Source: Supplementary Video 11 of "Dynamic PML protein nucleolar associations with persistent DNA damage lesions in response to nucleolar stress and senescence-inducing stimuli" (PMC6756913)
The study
The authors expose human non-cancerous cells to the topoisomerase II inhibitor doxorubicin, at a senescence-inducing dose, and use time-lapse and super-resolution microscopy to study the PML protein that gathers at nucleoli under such stress.

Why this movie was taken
It belongs to a set (Videos 8-11) following individual PML nucleolar structures in live cells. RPE-1 hTERT cells (immortalized retinal pigment epithelium) stably express EGFP-PML IV, shown here in grey; brighter means more tagged PML. No nucleolar or DNA marker is mentioned for this set. Cells were in 0.75 µM doxorubicin, imaged with a 40x objective at 37 °C in one of three sessions (2-24, 24-48 or 48-72 h after drug addition); which session is unsure. Single panel, a crop around a selected cell tracked after imaging. No clock or scale bar is visible in the frames seen; the frame interval is not given. The caption is only the video number, so the exact example is unsure.

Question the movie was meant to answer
Does a PML structure at the nucleolus keep its shape over hours in doxorubicin, or does it change, and if so how?

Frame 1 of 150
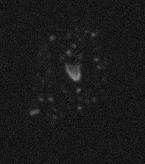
The nucleus of this RPE-1 cell already holds its PML in two forms: scattered small bodies and one much larger, cup-shaped assembly that probably sits against a nucleolus. PML normally self-assembles, helped by SUMO modification, into compact shells that gather partner proteins, and it mostly stays out of the nucleolus. Doxorubicin traps topoisomerase II on DNA and, in other work, also blocks RNA polymerase I. The nucleolus then segregates its components, and PML, especially isoform IV, collects on the nucleolar caps as bowls, which can extend into funnels or wrap the whole nucleolus as balloons [PMC11466457].

Here EGFP-PML IV is densest at the closed, rounded end and along the flanks of the cup, then thins toward a wide mouth with no visible rim, as expected for a bowl or funnel of PML wrapped over part of a nucleolus. The nucleolus itself is unlabelled, so that contact is inferred. Roughly twenty to thirty small foci around it, many of them faint, look like ordinary PML bodies; one short rod near the edge of this group could be an elongated body or a second nucleolar structure seen side-on.

The movie tests whether this cup is a stable coat or a stage that closes, shrinks or detaches as the nucleolus responds to the drug.

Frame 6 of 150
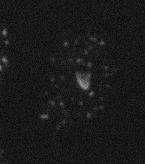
The large PML cup is holding its form, so it behaves as a stable coat rather than a rapidly remodelling condensate over these few frames. It keeps its dense, closed end, its flanks and its faint open mouth, and shows no sustained gain or loss of EGFP-PML IV. Cup and surrounding bodies shift largely together, as expected if the whole nucleus drifts while chromatin and the nucleolus hold these structures in place.

The clearest local change is one small PML body that moved closer to the closed end, mostly at the start, and then stayed beside it. It remains separate, so this is proximity without visible fusion; tethering to the same nucleolar region is possible, but so is chance movement or slight nuclear rotation. The short rod also persists, now lying at a different angle, still without a clue to whether it is nucleolar. The bright foci newly entering at the far side probably belong to a neighbouring nucleus.

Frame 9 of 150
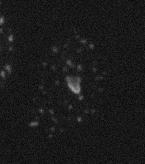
The PML cup keeps its shape while the cell carrying it moves, which suggests a coat firm enough to hold its form as its surroundings shift. Its dense closed end, bright long flank and faint mouth all persist. The interior looks fuller for one frame and hollow again in the next, which is flicker rather than PML entering the lumen.

The neighbouring nucleus and this one draw steadily closer, so the cells are probably still motile in doxorubicin. Within this nucleus, the bodies shift in the same general direction but by unequal amounts across its width, so the nucleus is probably turning or deforming slightly as well as drifting.

The small PML body by the closed end travels with the cup and stays distinct, with at most a slight further approach. This shared movement fits a common chromatin or nucleolar anchor, but simple carriage by the nucleus would look the same. No fusion, budding or closure of the mouth is visible.

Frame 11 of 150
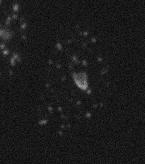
The nucleus is turning and carrying its PML structures round as a nearly rigid set. Bodies at opposite edges move by different amounts and in different directions, as in a rotation of a few degrees added to the drift. This favours turning over the deformation suggested earlier. Rotation is common in cultured cells, where the cytoskeleton pulls on the nuclear envelope; chromatin probably keeps the PML bodies in register.

The PML cup keeps its outline and dense closed end. Its interior looks fuller and the far flank less distinct in both later frames, which could reflect PML over the lumen or a slight tilt, but the grainy compressed signal leaves this unresolved.

The small body now almost touches the closed end. Its swing around the cup largely follows the nuclear rotation, while the gap narrows slightly; contact or fusion is not established.

The neighbouring nucleus keeps approaching and reveals a broad PML patch among its small bodies, possibly a nucleolar structure of its own.

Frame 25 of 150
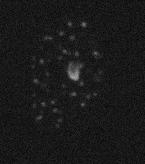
The PML cup is now changing shape and angle on its own, rather than being carried as part of a rigid set as I suggested earlier. The nucleus still drifts and turns by about 5 degrees, but the cup's long axis swings about 30 degrees the opposite way as the slanted, wide-mouthed cup gradually becomes a narrower, upright U. The underlying nucleolus may be rolling or rounding up, with its coat adjusting to that surface; tilting in depth would look similar. The coat's total EGFP-PML IV signal stays about level, so this is PML changing its arrangement rather than its amount.

From about frame 20, PML extends sideways from one edge of the mouth and stays there. This could be a flared rim or a small body docked against it. The densest PML remains at the closed end and the mouth stays open.

The small body beside the closed end has lost its near-contact and sits farther away, which weakens the case for fusion or a tight tether. The neighbouring nucleus has slid past and left, consistent with cells still moving in doxorubicin.

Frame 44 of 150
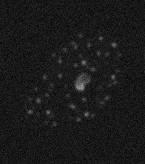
The PML coat is curling over its open side: the U-shaped cup becomes a bean-shaped pocket, dense at the old closed end and broad, faint and rounded at the former mouth. The lateral extension persists throughout and has joined this wider lobe, with a notch between it and the dense end. This favours a flared rim of the coat over a docked PML body. The rim may be spreading over a rounder nucleolar surface, but with that surface unlabelled and focus varying, a tilted cup seen more end-on could also explain the domed outline. Full closure is not established.

The coat also loses signal: its total EGFP-PML IV falls by about a fifth, while the small bodies look slightly brighter. Some PML may be leaving the coat for the nucleoplasm as it remodels, or part of a tilting coat may be moving out of focus; a general loss of fluorescence would have dimmed the small bodies too.

The nucleus drifts and turns roughly 25 degrees, fastest in the middle of the interval, and this time the coat turns with it. Two small bodies beyond the mouth keep their places relative to the coat, so chromatin probably holds the set in register. No small body visibly fuses with the coat, making reshaping of existing PML more likely than growth by fusion.

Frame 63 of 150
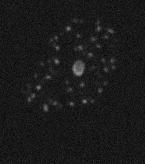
The PML coat is rounding up: the bean-shaped pocket becomes a compact, short oval. The notch beside the old closed end fills first, leaving a smooth ovoid around frame 57. That body then shortens and its brightness evens out, although the former closed end remains densest. No focus visibly joins the coat, so existing PML has probably spread over more of a rounding nucleolar surface. The outline and somewhat fainter interior in the last frames fit a closed or nearly closed shell, but this imaging cannot separate that from a cup seen more end-on or a PML-filled body.

Most surrounding PML bodies keep their arrangement around the coat and show little net rotation. Nuclear turning therefore cannot readily explain the change; reshaping of the coat or rolling of the nucleolus inside the nucleus fits better. Near the nuclear edge, small bodies shift locally and one focus ends up elongated, perhaps two close bodies, but fusion is not established.

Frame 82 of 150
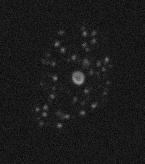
The PML coat is settling into a near-circular shell: the oval shortens, and by the last frames EGFP-PML IV forms a continuous rim around a dimmer centre. That makes the PML-filled body I allowed earlier less likely. The centre is not dark, as expected if PML above and below it contributes out-of-focus signal. Complete closure remains unproven, because a cup viewed down its mouth would also look like a ring. Probably the coat now encloses rounded nucleolar material. It could be a balloon around a whole nucleolus or, as in other work where PML funnels turn into separate compartments beside a reactivated nucleolus (PML nucleolus-derived structures) [PMC11466457], a packet set apart from it; without a nucleolar marker these cannot be told apart.

The shell's total signal starts to recover, by roughly a tenth, while the small bodies change little. PML may be arriving from the nucleoplasm, or the rounded shell may lie better in focus.

The nucleus turns by roughly 20 degrees, carrying the surrounding PML bodies around together. The densest part of the rim, at the old closed end, shifts in the same direction, so the coat appears coupled to the nucleus again rather than rolling separately.

From about frame 73, a compact body near the coat becomes a broader, fainter patch and stays so. It may be spreading, overlapping another body or leaving focus; it does not join the shell. No body visibly fuses with the coat.

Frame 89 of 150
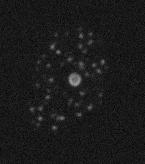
The PML coat has stopped visibly remodelling and is holding as a near-circular shell. Its continuous EGFP-PML IV rim and dimmer centre persist at nearly constant size, with only grainy flicker inside. Rounding has therefore probably reached a stable form, in which a cohesive PML layer encloses compact, rounded material. Because the nucleus drifts with little rotation, the shell is seen from much the same angle, so this persistence cannot rule out a cup viewed down its mouth. Nor can it show whether the shell still touches an active or segregated nucleolus.

The surrounding PML bodies move in nearly the same direction and keep their places around the shell, as expected if chromatin holds them. The broad, faint patch beside the shell remains separate. Near the nuclear edge, a weak body comes into view beside a brighter one and the pair ends as a short rod; close apposition or a focus change is as likely as fusion.

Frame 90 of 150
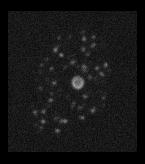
The PML shell shows no biological change in this single step. Its near-circular EGFP-PML IV rim, dimmer centre and diameter all persist, and the surrounding PML bodies keep exactly the same spacing and angles around it. The shell and all the bodies are displaced together as a blank border appears, and even the background grain seems to move with them, so this is most likely the same picture re-cropped rather than nuclear migration or rotation.

The broad, faint patch beside the shell breaks into a fine checkered texture, which is compression rather than PML dispersing, and it remains separate from the rim. The paired foci near the nuclear edge also stay side by side as a short rod.

This step therefore adds probably no time and no new viewing angle to the shell's steady state, so whether the coat is fully closed, and what it encloses, remain unresolved.

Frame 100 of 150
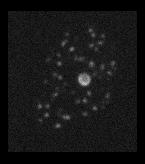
The PML shell is gaining EGFP-PML IV while holding its rounded form. Its total signal rises by about 14% and its rim brightens, yet its outline barely changes, no body joins it, and the surrounding small bodies do not brighten, so a general gain in brightness is unlikely. The shell is probably taking up PML from the nucleoplasm: in other work PML IV in nuclear bodies exchanges with the soluble pool within minutes [PMC2854101]. A shell moving into better focus could add to this. One side of the rim looks somewhat denser in the later frames; this could be uneven PML or a slight tilt, and flicker inside limits the reading.

The nucleus drifts and turns. Surrounding bodies swing around the shell by about 5 degrees, with those at opposite ends moving by unequal amounts but mostly keeping their spacing, so true rotation resumes after the shared shift in the last note.

The broad patch near the shell becomes more compact by the end while keeping its place, so I now favour a focus change or overlapping bodies over lasting dispersal. A small body on the opposite side moves slightly toward the shell relative to its neighbours, probably by local chromatin motion, but remains well separated. No fusion or budding is visible, and whether the shell is fully closed stays unresolved.

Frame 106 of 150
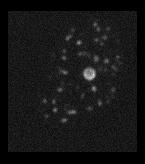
Two small PML bodies near the shell have probably fused. Between frames 103 and 104, the farther body disappears while the one nearer the shell abruptly doubles in brightness, and it stays about twice as bright through frame 106. The brightened body carries about as much signal as the two together did one frame earlier, as expected if they pooled their EGFP-PML IV. PML bodies are known to merge on contact through SUMO-dependent and multivalent interactions. They stood roughly two-thirds of a shell diameter apart one frame earlier, and no bridge or contact is seen, so the meeting itself fell between frames and opposite shifts in focus remain possible, though a matching gain and loss would then be a coincidence. A fainter third body beside them persists separately.

On another side of the shell, a second pair draws together into a short rod and then a tailed focus, which could be early fusion or close apposition.

The shell takes no part in this fusion: its diameter, rim and dimmer centre persist, and the brightened body remains separate. It does keep brightening slowly, by several percent, without touching any body, so it is probably still gaining PML from the nucleoplasm. The nucleus mainly drifts, fastest after frame 103, with little rotation.

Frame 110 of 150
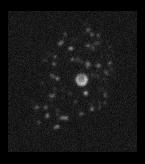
The PML shell is keeping its rounded form while small bodies around it shift locally, which fits a cohesive coat no longer remodelling. Its diameter, continuous EGFP-PML IV rim and dimmer centre persist, and its slow brightening is levelling off; pattern changes inside are compression. Most surrounding bodies keep their places relative to the shell. The first and last steps appear to be the same picture re-cropped, so the back-and-forth displacement of the whole set is largely repositioning, and almost no rotation is seen.

The tailed focus I read as possible early fusion resolves again into two foci in frames 109-110, so that pair was probably only closely apposed or blurred by focus.

The body that brightened near frame 104 stays compact and about twice as bright as before, which supports a lasting gain of PML by fusion over a passing focus change. It moves back toward the shell by about a tenth of the shell's diameter, to the distance it held at frames 104-105, so this is local jiggling rather than a steady approach. A clear gap remains, without a bridge.

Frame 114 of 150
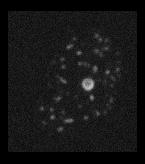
The PML shell stays a round, apparently stable coat while the nucleus carries it along. Its diameter, continuous EGFP-PML IV rim and dimmer centre all persist, its brightness has reached a plateau, and the sharper, speckled centre in the last frame is within the usual flicker. The nucleus drifts at every step and also turns by about 3-4 degrees, because bodies at its opposite ends move by clearly unequal amounts. The round outline looks the same after this turn, but an in-plane rotation cannot reveal an opening above or below.

The bright body beside the shell keeps a gap and follows the rotation. It looks slightly elongated and dims by roughly a tenth or a little more, but is still far brighter than before it gained signal, so fusion with its lost neighbour remains the better reading.

The pair that had separated blurs into a tailed rod again from frame 111, so repeated close apposition or focus changes fit better than merging. Another body moves slightly outward, away from the shell and its nearest neighbour, probably through local chromatin motion.

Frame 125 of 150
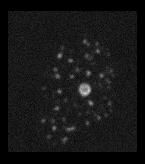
The nucleus is turning with the PML shell at its centre, and the coat does not visibly remodel. After little rotation up to frame 119, bodies on all sides swing about 10 degrees around the shell, mostly keeping their distances from it, so chromatin probably holds the set in register while the cytoskeleton turns the nucleus. The shell's diameter, continuous EGFP-PML IV rim and dimmer centre persist, again fitting a cohesive coat, though in-plane turning still cannot show whether it is closed.

The clearest local event is in a faint row of bodies near the shell. Between frames 123 and 125 one apparently leaves its partner and comes closer to the shell by almost half a shell diameter, without contact. This exceeds what rotation explains; a local chromatin move is possible, as is one body fading while another enters focus.

The tailed rod becomes a compact focus by about frame 118. Without clear brightening, loss of its faint partner from focus is at least as likely as fusion.

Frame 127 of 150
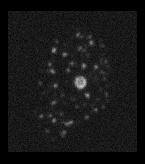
The nucleus keeps turning around an unchanged PML shell, so the coat still behaves as a stable layer that moves with its surroundings. Bodies on all sides swing about 3-4 degrees around it, with both steps contributing, while mostly keeping their distances. The larger shared jump in the second step, roughly two-thirds of a shell diameter, says little about the coat. It could be a quick nuclear drift or image repositioning. The shell's diameter and continuous EGFP-PML IV rim persist, and the speckling in its dimmer centre is the usual flicker.

Near the far nuclear edge, two touching PML foci become a more continuous rod, which tilts somewhat more than the nuclear rotation alone explains. They may be merging, but the rod's length barely changes, so overlap or a focus shift is as likely. Two neighbouring bodies also draw slightly closer without touching, probably through local chromatin motion. No body joins or leaves the shell.

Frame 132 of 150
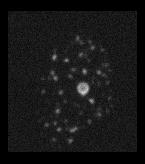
The PML shell is losing its even symmetry: after a long stable phase, EGFP-PML IV thickens on one side of the rim. That side looks brighter from about frame 129 and bulges into a small blunt point by frames 130-132, so this outlasts the flicker. PML may be gathering there as a bud or as the edge of an opening, but a small PML body docked on the coat, or the shell tilting, would look similar. The rest of the rim, the dimmer centre and the total signal persist, so the shell is rearranging rather than gaining PML or collapsing. The point does not aim directly at the nearby bright body, and a clear gap remains between them.

The nucleus drifts and turns about 3-4 degrees, carrying most bodies around the shell. One body gradually approaches the shell by about a sixth of its diameter without contact, probably through local chromatin motion. The rod near the far nuclear edge becomes two-lobed again, which weakens the merging I suggested.

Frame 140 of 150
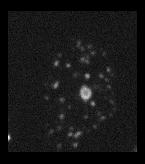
The PML shell probably takes in one of the small PML bodies, and this ends its long round phase. The body that had left its row and come closer sits about two-thirds of a shell diameter from the rim through frame 138, then vanishes at frame 139, just as the shell bulges on the side facing it. In the same few frames the coat's outline grows by about a tenth and its total EGFP-PML IV by slightly more, after a long plateau, which supports added material over simple stretching or tilting. The gain is somewhat larger than the signal the body carried, and no bridge is seen, so loss of the body from focus while the coat deforms remains possible.

The earlier one-sided point persists on the opposite side, so by frame 140 the shell is a two-ended oval, longer but not narrower, around a dimmer, elongated centre. The nucleus turns only about 2-4 degrees in plane, too little to explain this. No opening is clear.

The bright body on the pointed side moves nearer, mostly after frame 137, by about a sixth of the shell's diameter, and still shows a gap. Elsewhere, two bodies become a rod that shortens and swings round far more than the nucleus, so fusion is possible but unproven. Another body jumps beside the rod near the far nuclear edge between frames 133 and 135, without clearly merging, which suggests local chromatin movement. Much brighter PML structures, probably in other cells, show briefly at the border around frames 137-138 and again on another side at 140.

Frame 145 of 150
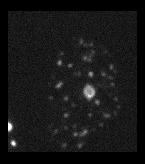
The PML coat remains a closed-looking, tapered oval, so its departure from a round shell lasts beyond flicker but has not led to opening, budding or collapse. The signal and area it gained near frame 139 are kept, as expected if it absorbed the small body that vanished there; a passing change of focus would more likely have reversed. Its outline looks rounder and its centre fuller around frames 141-142. By frames 143-145 one end is again drawn to a blunt point, and the final frame shows a continuous EGFP-PML IV rim around a dimmer centre. A coat stretched over deformed nucleolar material, or one that has not yet smoothed out the added PML, would look like this. The nucleus drifts and turns only about 1-2 degrees, so in-plane rotation is not the cause.

The neighbouring bright body keeps its gap and dims slightly, so its approach has stopped without visible transfer of PML to the shell. Elsewhere, the recently formed rod lengthens and looks two-lobed again, which weakens the fusion I suggested.

Of the two much brighter PML structures now at the border, the first was already there at frame 140 and the second enters from frame 142; they probably belong to another approaching nucleus.

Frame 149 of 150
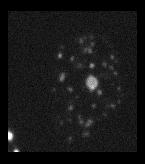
The PML coat nears the end of the movie as one continuous, closed-looking body, still reshaping slightly but not opening, shedding PML or collapsing. Its tapered end persists and is sharpest at frame 148. In frame 149 the outline is a smoother oval and the centre looks filled, but one checkered frame is no evidence that PML entered the lumen. The initial open cup has therefore become a rounded, shell-like structure, and no visible fusion took part in that closing; the signal it gained while round probably came from the nucleoplasm, with one small body probably added near frame 139. Tilt keeps full closure unproven.

The nucleus turns about 3-5 degrees with the bodies around the coat, and drifts fastest in the last step. The very bright PML structures of the presumed neighbour move the opposite way, so this is real cell movement rather than image repositioning. The small body beside the coat keeps its gap. The distant rod becomes smoother and swings more than the nucleus, suggesting local chromatin motion; fusion remains unproven.

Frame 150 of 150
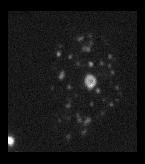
The PML coat ends the movie as the same compact, slightly tapered body, carried along by its nucleus without opening, budding or taking in a neighbour in this step. Its EGFP-PML IV rim is continuous and a small, off-centre dim area is visible again, so the filled look in frame 149 was flicker, not PML entering the lumen. The small body beside it keeps its gap.

The surrounding bodies shift almost equally with the coat, so this step is nearly pure drift, with about a degree of turning at most. The presumed neighbour's bright PML structures move the opposite way and one leaves the crop, which supports two cells sliding past each other.

In this cell, then, the PML structure did not keep its shape: an open cup rounded into a shell-like body, brightened while round, and later deformed mildly, probably after absorbing one small body. The closing itself was probably a rearrangement of PML around nucleolar material, but full closure and the contents, a whole nucleolus or a separate packet derived from one, remain unproven without depth or a nucleolar marker.

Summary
Doxorubicin traps topoisomerase II and, in other work, also inhibits RNA polymerase I, after which PML, especially isoform IV, is drawn to the stressed nucleolar caps [PMC11466457]. This RPE-1 nucleus shows EGFP-PML IV in one large assembly, probably coating nucleolar material, among many small PML bodies. The frame interval is unknown, so times are frame numbers; several frames (41, 44, 52, 78, 90, 107, 110, 144) repeat the one before.

The coat begins as an open cup and holds that form until about frame 11. It narrows to a U by frame 25, curls into a bean-shaped pocket by frame 44, and becomes a compact oval by frame 63. By frame 82 it is a near-circular ring with a dimmer centre, stable in outline until about 128. One side then thickens. At frame 139 a small body beside the coat vanishes as the coat bulges toward it, and the coat is a tapered oval until the end.

No small body visibly fuses with the coat while it closes, so closing was probably a rearrangement of existing PML. The one at frame 139 probably does fuse, and two small bodies probably fuse with each other at frame 104. The nucleus drifts and turns, carrying most bodies together, probably because chromatin holds them in register.

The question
The PML structure does not keep its shape. An open cup (frames 1-11) closes up through a U and a bean-shaped pocket (25-44) and an oval (63) into a rounded, shell-like body (82-128), which later deforms mildly (129-150). It does not visibly open, split or collapse.

The movie answers this partly. The change in outline is clear, and frames 1, 44 and 100 show it best. Its meaning is less clear: without depth, a cup seen down its mouth could look like a ring, and without a nucleolar marker the contents are unknown. The ring could be a balloon around a nucleolus, or a PML nucleolus-derived structure, which in other work forms from a funnel beside a reactivated nucleolus [PMC11466457]. It is one cell, with no untreated comparison, and the hours covered are unknown. Supplementary Video 9 of the same set shows the reverse order, a ring that tapers, grows a tail and becomes an open cup, so cup to ring is not the only direction.

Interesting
First, the coat's total signal is not constant. It falls by about a quarter while the cup curls over (frames 15-50), rises by about 40% while the shell is already round or nearly so (63-108), then stays level until about 137. The small bodies do not dim during the fall and brighten only slightly during the rise, so a general change in brightness is unlikely. PML may leave during remodelling and return from the soluble pool, with which PML IV exchanges within minutes in other work [PMC2854101]. I am fairly sure of the change, unsure of the cause, because tilt and focus could contribute. Z-stacks and photobleaching of the coat would separate these.

Second, fusion. At frame 104 one body's signal becomes the sum of two, and at frame 139 the coat gains about a tenth in area and signal as a facing body disappears. Confidence is fairly high for the first and moderate for the second, since both happen between frames. Faster imaging in depth would show the contacts. More small bodies are also detectable by frame 44 (about 35 against about 18 with the same strict threshold), but they are brighter too, so many may simply have become visible.

Third, the coat's axis swings about 30 degrees against the nuclear rotation while open (frames 11-25), but mostly turns with the nucleus later. It may change its anchoring as it closes. Confidence is low to moderate, because tilt could mimic this. Imaging in depth with nucleolar and rDNA markers would test it.

